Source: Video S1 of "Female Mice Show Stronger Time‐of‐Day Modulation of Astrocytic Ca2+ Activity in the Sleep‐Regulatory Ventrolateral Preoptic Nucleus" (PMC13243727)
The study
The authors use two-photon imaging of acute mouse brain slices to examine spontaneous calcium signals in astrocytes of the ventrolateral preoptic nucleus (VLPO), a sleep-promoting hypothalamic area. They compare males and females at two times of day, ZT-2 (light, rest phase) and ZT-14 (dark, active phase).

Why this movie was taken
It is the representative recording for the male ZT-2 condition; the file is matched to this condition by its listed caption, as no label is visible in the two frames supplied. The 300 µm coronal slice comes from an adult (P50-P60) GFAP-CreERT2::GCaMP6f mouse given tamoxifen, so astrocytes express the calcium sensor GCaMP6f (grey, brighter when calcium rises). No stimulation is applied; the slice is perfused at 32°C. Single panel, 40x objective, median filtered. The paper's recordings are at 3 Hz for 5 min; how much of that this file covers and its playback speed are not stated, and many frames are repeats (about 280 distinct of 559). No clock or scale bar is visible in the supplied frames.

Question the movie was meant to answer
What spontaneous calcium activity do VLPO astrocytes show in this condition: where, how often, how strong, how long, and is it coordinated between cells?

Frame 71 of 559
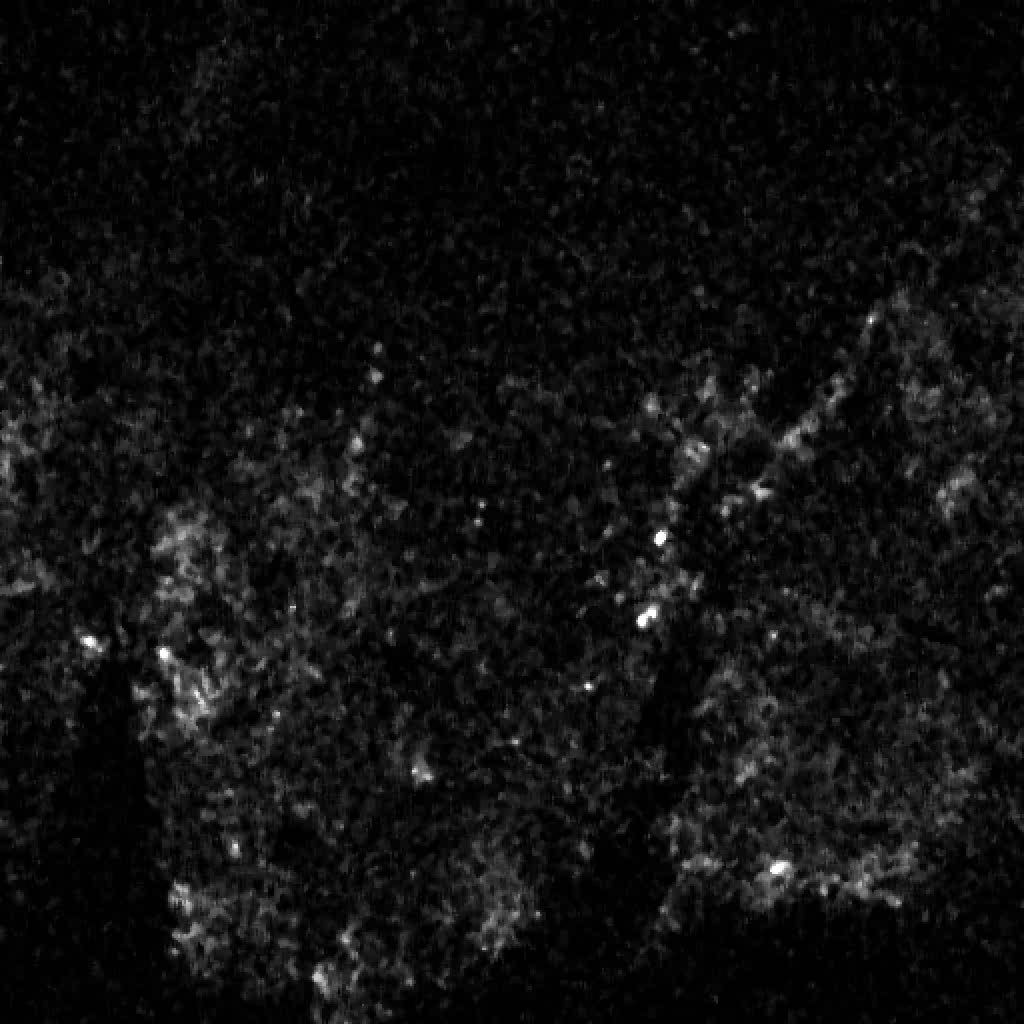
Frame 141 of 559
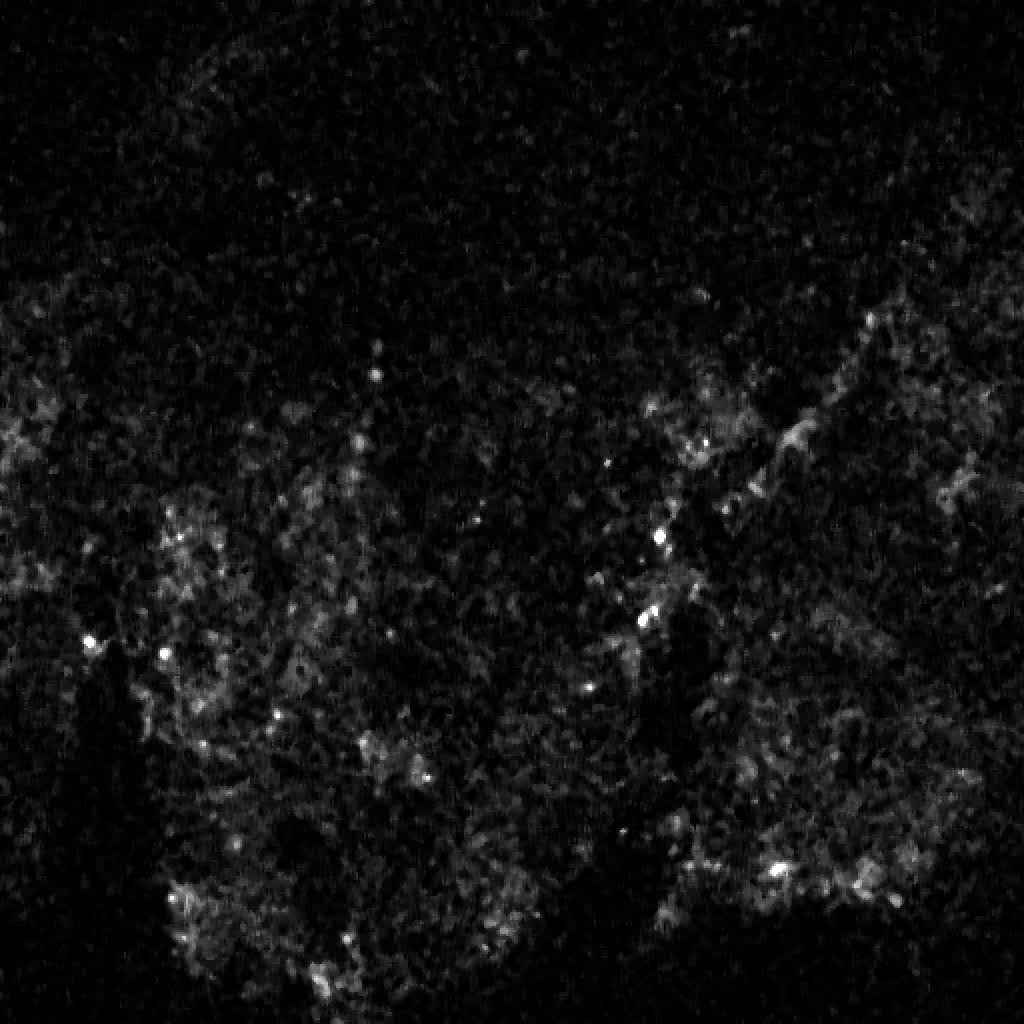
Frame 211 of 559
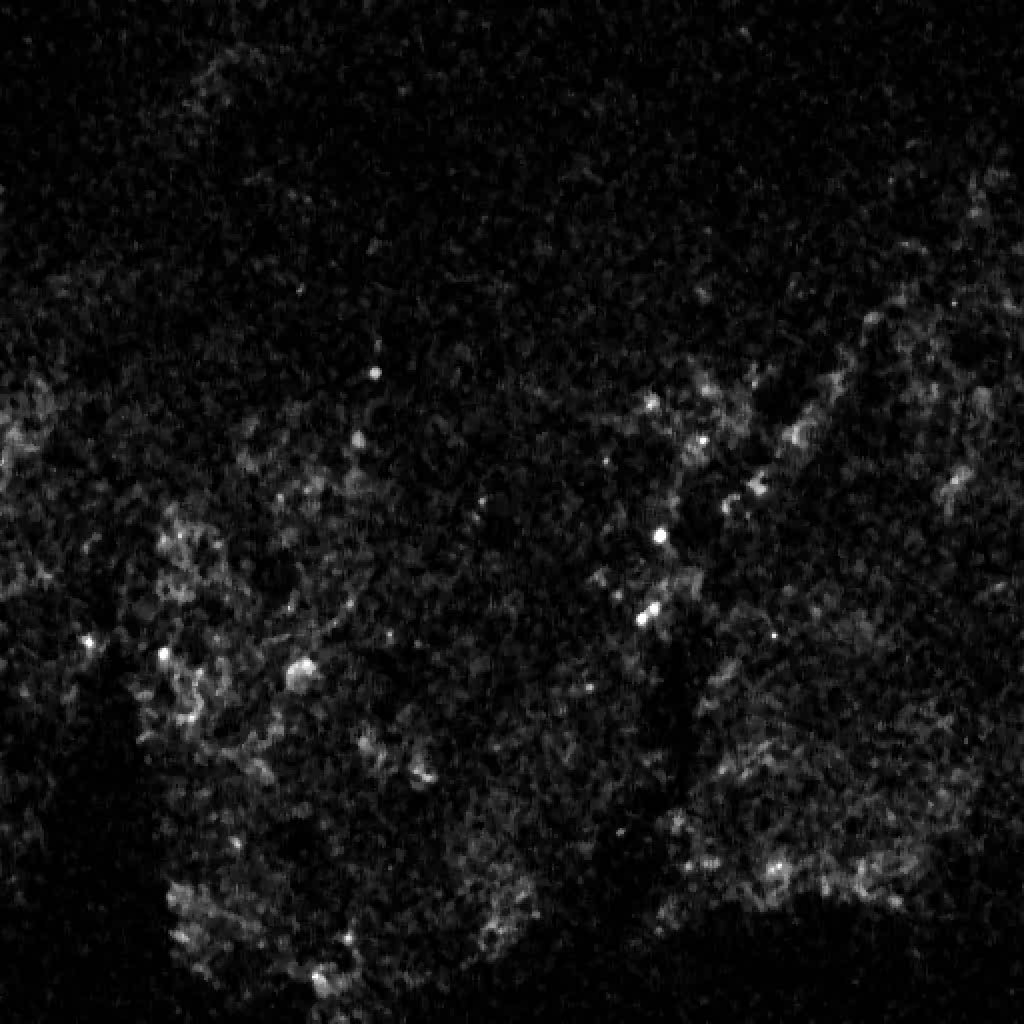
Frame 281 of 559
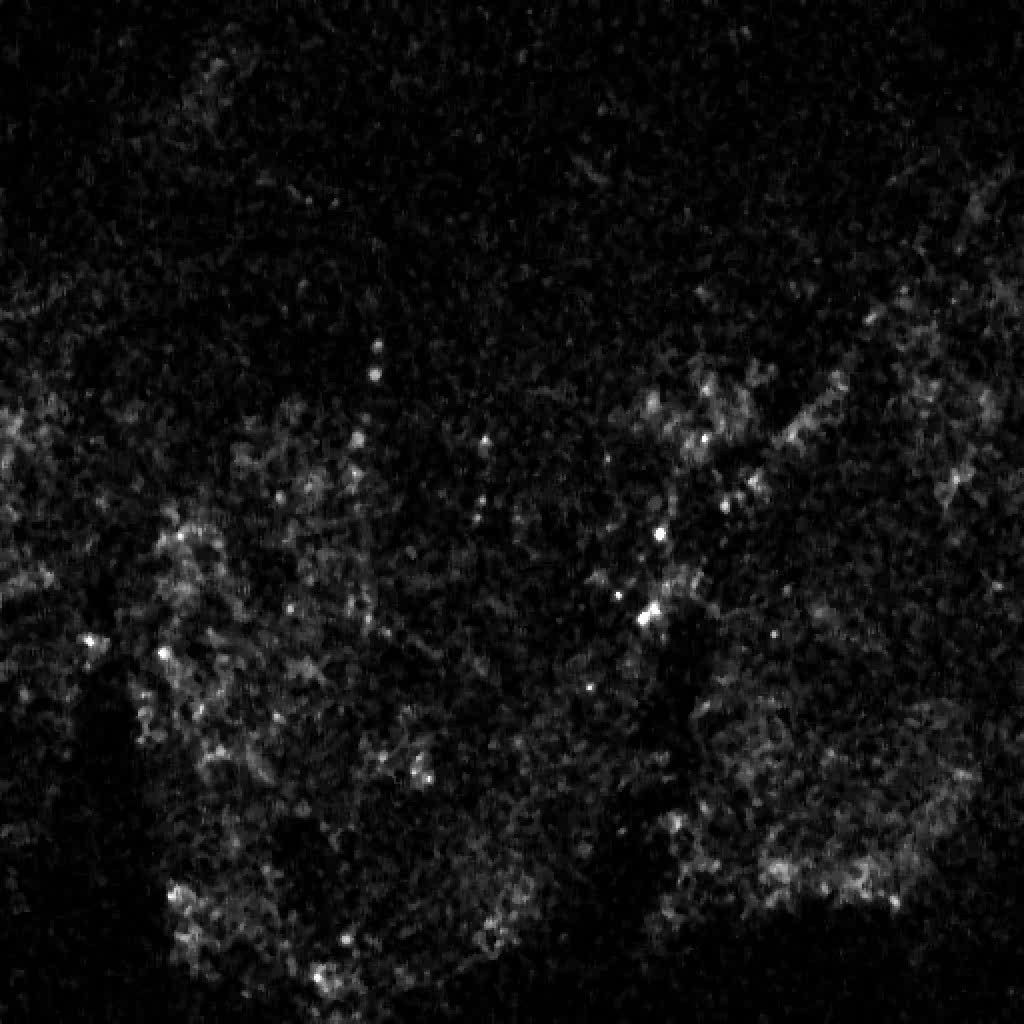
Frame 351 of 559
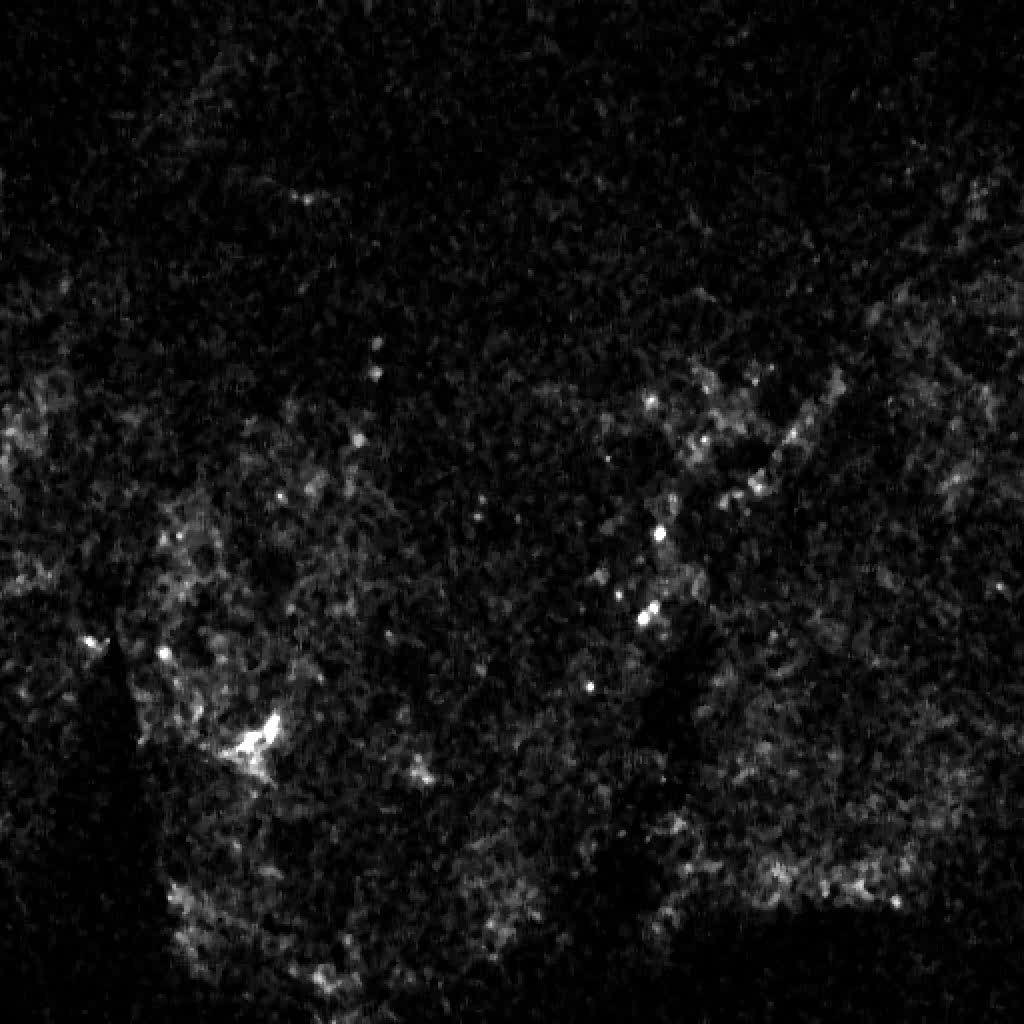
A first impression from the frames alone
Pacemaker-like calcium pulses in one astrocyte compartment. Eight flares at about 125, 146, 161, 179, 198, 214, 237 and 258 are separated by 21, 15, 18, 19, 16, 23 and 21 frames. The mean is 19 and the coefficient of variation about 0.15, calculated from the noted peak times. Each flare lasts about five frames at half height and returns near background. Random spontaneous events would usually be more scattered, so a recovery process probably sets the pace: store refilling, IP3-receptor recovery or a rhythmic input. If each frame is one 3 Hz scan, the spacing is about 6 s and the flares last about 2 s, which is fast for spontaneous somatic astrocyte calcium. The time base is uncertain because the background says many frames repeat, whereas the notes found none repeating.

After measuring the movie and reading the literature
One brain cell pulses evenly, then irregularly
In a slice of a mouse sleep centre, one soma-sized spot that is probably an astrocyte was silent, then flashed with calcium eight times at fairly even spacing, and afterwards flashed irregularly, so it is a brief regular run in one cell and not a lasting pacemaker.

First, what failed or could not be run. No drug or knockout test exists in these movies, so the mechanism is untested. The test that would refute the finding, a refractory random process, is not clearly beaten: with a 12-frame dead time the run has P 0.06, and with 14 frames 0.23. The run is 7 of 17 intervals in 1 of 34 active sites, and no other movie repeats it (0 of 3).

The flares themselves are real. A compact triangular body, presumably an astrocyte soma, brightens 8 times between frames 125 and 258 at intervals of 21, 15, 17, 20, 16, 23 and 21 frames (mean 19.0, CV 0.158). Each is 3.7-6.6 frames wide. The first reader's times were right to within a frame.

They are not an imaging artefact. Frames are distinct, noise is uncorrelated between neighbours, shift is under 0.2 half-resolution pixel, and neither static spots nor the rest of the field carry the rhythm.

The context changes the meaning. The body is silent for 120 frames first and fires irregularly afterwards (mean 29.5 frames, CV 0.61; whole train 0.44-0.61). 'Pacemaker' describes a selected run, not the cell.

Some recovery process, or a temporarily steadier state, is still favoured. With dead times of 0 and 9 frames P is 0.00007 and 0.008, and shuffling the cell's own intervals gives about 0.01. Choosing among the 6 sites of this movie would weaken that to roughly 0.06, and among all 34 to 0.3. A later 9-frame interval argues against a fixed long dead time. Flares grew taller and wider through the run, which does not suggest stores running down, though saturation limits this.

No outside driver was found. The neighbouring active cell coincides at chance (3 of 14, P 0.56) and no site beats the shifted-trace null. Against this, one nearby spot co-varies weakly (P 0.03), chosen after the fact. Activity rises with time in three of four movies, so imaging may have helped start the burst.

The source paper gives 0.15 events per second per astrocyte for this condition. At 3 Hz per frame the run is 0.158 Hz, an average pace. I found no interval statistics in its text, Figures 1-2 or supplement. The nearest paper opened, PMC10754692, already describes recovery-shaped intervals that lengthen, and CVs of 0.17-0.94. What is left as new is one cell's brief regular run, worth counting in the raw recordings.

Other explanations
(1) Chance run plus selection of cell and window: about 15%. For: 1 of 34 sites, and 7 of 17 intervals of this cell. Against: within-cell shuffle P about 0.01.
(2) Sustained intrinsic pacemaker: about 8%. For: spectral peak at 18.75 frames. Against: silent start, late CV 0.61.
(3) Rhythmic outside input: about 8%. The neighbouring active cell coincides in 3 of 14 events against 2.7 by chance (P 0.56). The best correlated site elsewhere (0.47) is below the shifted-trace null median (0.48). Counting for it: a nearby spot (x 188, y 717) has r 0.35, shift P 0.03, but was picked afterwards. Unlabelled or out-of-plane inputs cannot be seen.
(4) A neuron or other cell with leaky sensor expression, overlapping the above: about 10%. No marker can decide it.
(5) Imaging-driven activity, as a contributor to onset: about 15%. For: active area doubles in this movie and rises 6-7 fold in male ZT-14 and female ZT-2. Against: not in female ZT-14; it would not set the spacing.
(6) Repeated frames, focus wobble or scan artefact: below 2%. Likelihoods overlap and do not add to 100.

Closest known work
Nearest: PMC10754692 (opened). It says intervals often lengthen after stimulation (cumulative refractoriness) and that CVs across cell types run from 0.17 (hepatocytes) to 0.94 (astrocytes). Same: recovery shapes the intervals. Differs: a model fitted to stimulated cells. The run here (0.158) is just below that range but is a selected 7 intervals; the whole train (0.44-0.61) is inside it.
PMC13243727 (source, opened): same preparation, mean rate and durations; no interval statistics.
PMC3531454 (opened): SD-to-mean slope of 0.2-1 from single cells including astrocytes; CV below 1 needs negative feedback.
PMC12373179 (opened): recovery from feedback sets the slope in HEK cells. It cites Skupin 2008 and Schipke 2008, which I did not open.
PMC3893197 (opened): much slower spontaneous oscillations in striatal astrocytes in slices, sampled every 2 s.
Left as new: only the interval description of one presumed VLPO astrocyte.

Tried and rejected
A first ROI was misplaced below the soma and gave diluted peaks; redone from the peak-minus-quiet image. A static-spot 'rhythm' at 18.75 frames came from including the soma; without it band power is 0.037. The global-mean correlation of 0.48 was the same error; without the cell it is -0.08. Repeated frames, drift, neighbour drive and a field-wide rhythm were tested and not found. A search for a laser-heating paper found no matching open paper. One read used a wrong paper id.

